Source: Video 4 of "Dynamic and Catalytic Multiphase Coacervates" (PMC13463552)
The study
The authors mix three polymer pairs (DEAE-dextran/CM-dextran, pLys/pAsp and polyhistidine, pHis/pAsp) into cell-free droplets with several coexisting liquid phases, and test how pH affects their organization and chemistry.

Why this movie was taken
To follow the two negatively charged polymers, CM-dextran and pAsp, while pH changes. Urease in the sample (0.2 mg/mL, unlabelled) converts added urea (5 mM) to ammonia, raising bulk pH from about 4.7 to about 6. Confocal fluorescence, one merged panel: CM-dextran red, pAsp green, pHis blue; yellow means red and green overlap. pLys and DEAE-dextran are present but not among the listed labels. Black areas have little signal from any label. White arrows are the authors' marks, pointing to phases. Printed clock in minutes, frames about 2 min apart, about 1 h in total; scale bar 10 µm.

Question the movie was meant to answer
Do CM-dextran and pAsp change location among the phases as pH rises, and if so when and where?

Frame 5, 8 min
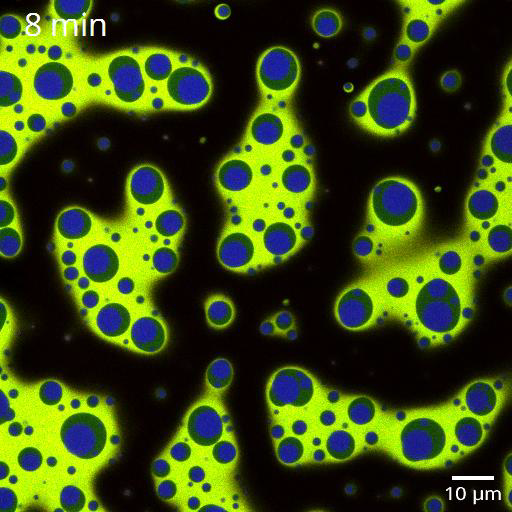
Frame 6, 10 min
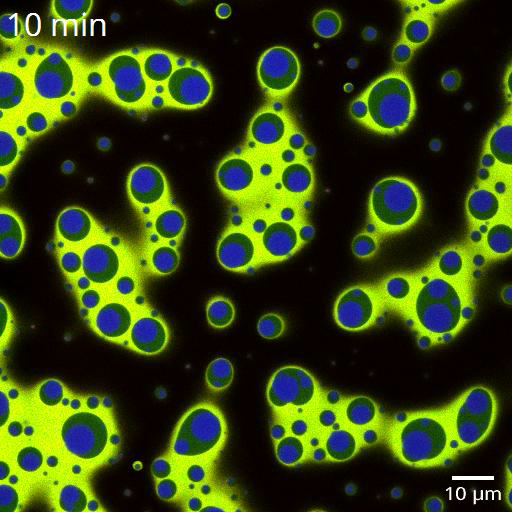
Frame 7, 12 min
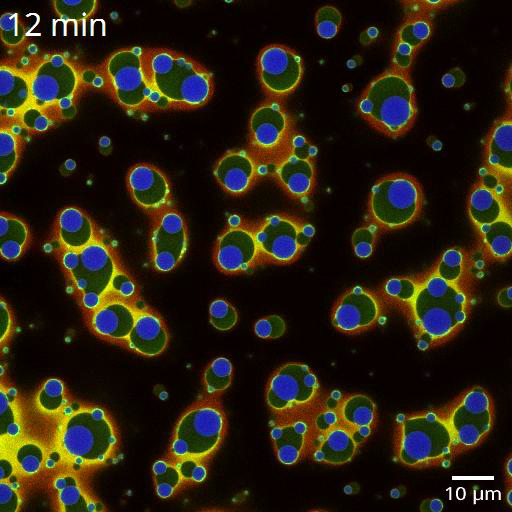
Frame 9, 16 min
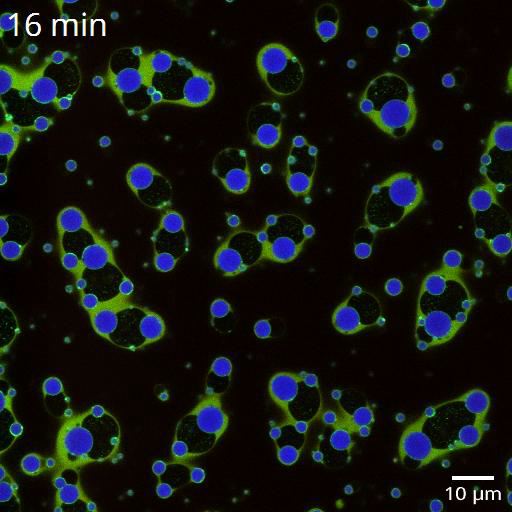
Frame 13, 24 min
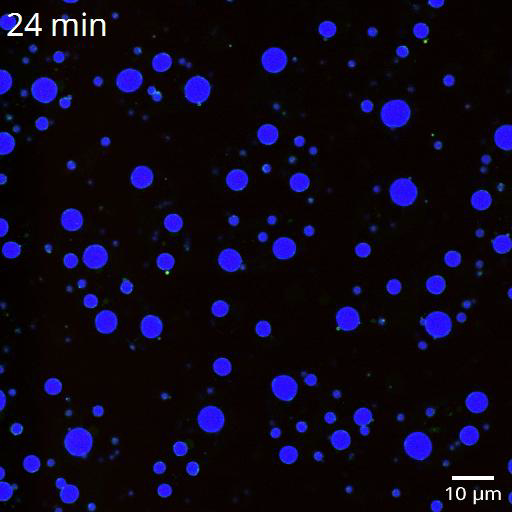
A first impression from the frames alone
PAsp leaves the CM-dextran host, is briefly richer in the third phase, then reverses within about 2 min. Frames: pAsp and CM-dextran overlap in the host at 10 min. At 14 min CM-dextran dominates the host and pAsp is stronger in the third phase. At 16 min the third phase is nearly empty and pAsp again overlaps CM-dextran in thin collars and films. Opposite changes in two neighbouring phases cannot come from one display scaling. Knowledge: pHis loses charge around pH 6 and carboxylates gain charge as pH rises. Inference: a monotonic pH rise gives a non-monotonic partition. Either pLys and DEAE-dextran swap as the best pAsp partner within a narrow pH window, or this is a transient state that exists only while pH is moving.

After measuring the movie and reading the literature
A polymer's phase preference flips twice within minutes
In one movie of man-made multi-phase droplets made steadily less acidic, one charged polymer (pAsp) first drains from the outer liquid so that the neighbouring phase holds relatively more of it, and two minutes later it is about ten times denser in the now shrunken outer liquid than in that phase.

These cell-free droplets hold several liquids at once. As urease raises pH, the movie asks where two negatively charged polymers, pAsp and CM-dextran, go. The first reader saw pAsp leave the outer (host) liquid, become relatively richer in the third phase, and reverse within two minutes.

What was not tested comes first. No other movie labels pAsp, no polycation is labelled here, and there is one focal plane. My masks rest on the same colours I measure, so the counts are partly fixed by selection; I had no calls left to repeat them without it.

Within those limits the flips are there. The third-phase to host ratio of pAsp signal is 0.34 at 10 min, 2.96 at 14 min and 0.09 at 16 min. All 28 measurable objects, of at least 49 labelled, are above one at 14 min and below one at 16 min. The firmest part is the emptying: third-phase pixels chosen at 14 min alone fall from 74 to 11. CM-dextran falls in the collars as pAsp rises, in 22 of 22.

The meaning is narrower than claimed. From 10 to 14 min the host loses far more pAsp than the third phase gains, and the third phase is no brighter than at 8-10 min. At 16 min total host pAsp is unchanged within mask error, while the host area is about three to five times smaller and most CM-dextran is gone. The apparent return is mainly concentration by contraction.

Some results speak against a simple account. The movie begins host-rich, opposite to the paper's fixed pH 4.5 sample. The third phase empties further than the fixed pH 5.7 sample does, and later matches the bath in 34 objects, so it could be a dilute vacuole. Yet the polylysine phase persists in Video 3. I put stepwise reorganization at 55%, a vacuole at 22% and a double partner swap at 15%.

The paper's caption reports the 14 min separation, disappearance and later dilute mixture, and its static images show a reversal in the direction of the second flip. The 16 min state is not described in what I read. Repeated polyanion relocation under kinetic control and transient order under a one-way enzyme pH ramp are known. This is a new case of a known kind. Fixed, closely spaced pH samples with pAsp and polylysine labelled, z-stacks and varied urease dose would decide it.

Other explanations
1. Third phase dissolves into a dilute vacuole and releases pAsp: 22%. For: speckled interior at 16-22 min; late level equal to bath in 34 objects; vacuolation occurs in fuel-driven droplets. Against: pLys-labelled droplets persist to 58 min in Video 3. Not tested here: pLys label.
2. pAsp swaps polycation partner twice (pLys versus DEAE-dextran), the first reader's idea: 15%. For: pLys leaves the outer phase and DEAE-dextran appears outside during the ramp. Against: integrated host pAsp does not clearly rise at 16 min. Not tested: labelled polycations with pAsp.
3. Energy transfer or quenching between dyes: 5%. For: green recovers in the host as red falls. Against: green was brightest when red was highest (10 min), and third-phase green falls at the same time. Dye pair inferred from other figures.
4. Display scaling, bleed-through, saturation or frame order: 3%. Against: opposite changes in adjacent regions; red-from-green bleed at most about 0.26 (third phase, 14 min); pHis overlap is highest between consecutive frames around 7-10. Merged 8-bit compressed video cannot exclude it fully.

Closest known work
PMC13463552 (source, opened): 14 min separation, disappearance, dilute return, and a static two-pH reversal. Left over: the 16 min state and its measurement.
PMC9828839 (opened), nearest outside paper: fuel-driven droplets where the polyanion pU leaves the shell, dissolves and re-enters as a core in a vacuole, found only under kinetic control. Same: a polyanion changes phase more than once in one run. Different: chemical fuel that rises and falls, other polymers.
PMC8179374 (opened): a one-way enzyme pH fall makes a GOx/DEAE-dextran outer phase on ATP/pLys grow and then decay. Same: transient multiphase order under a one-way ramp. Different: pH falls; no two-polyanion swap.
PMC12716314, PMC12462745: search results only, not opened.
Left as new: pAsp ratio flipping twice during a one-way enzyme pH rise, with CM-dextran leaving after pAsp, in one movie.

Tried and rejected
Rejected: frame misordering, display scaling and saturation as sole cause. Host-to-third transfer as main route at 10-14 min: host loses about 9.5 units, third phase gains about 1.1. Net pAsp return to the host at 16 min: not supported, integral -27% to +12%.
Failed or inconclusive: first third-phase masks before 12 min were empty or tiny, replaced in a check, where 4-10 min cores are still only 126-719 px. No sharp second boundary resolved inside the 12 min host. Late third phase not distinguishable from bath.
Not run (call limit): selection-free masks, all labelled objects, remaining figures. Not possible from the files: out-of-plane volume, pAsp with labelled polycation, raw channels.

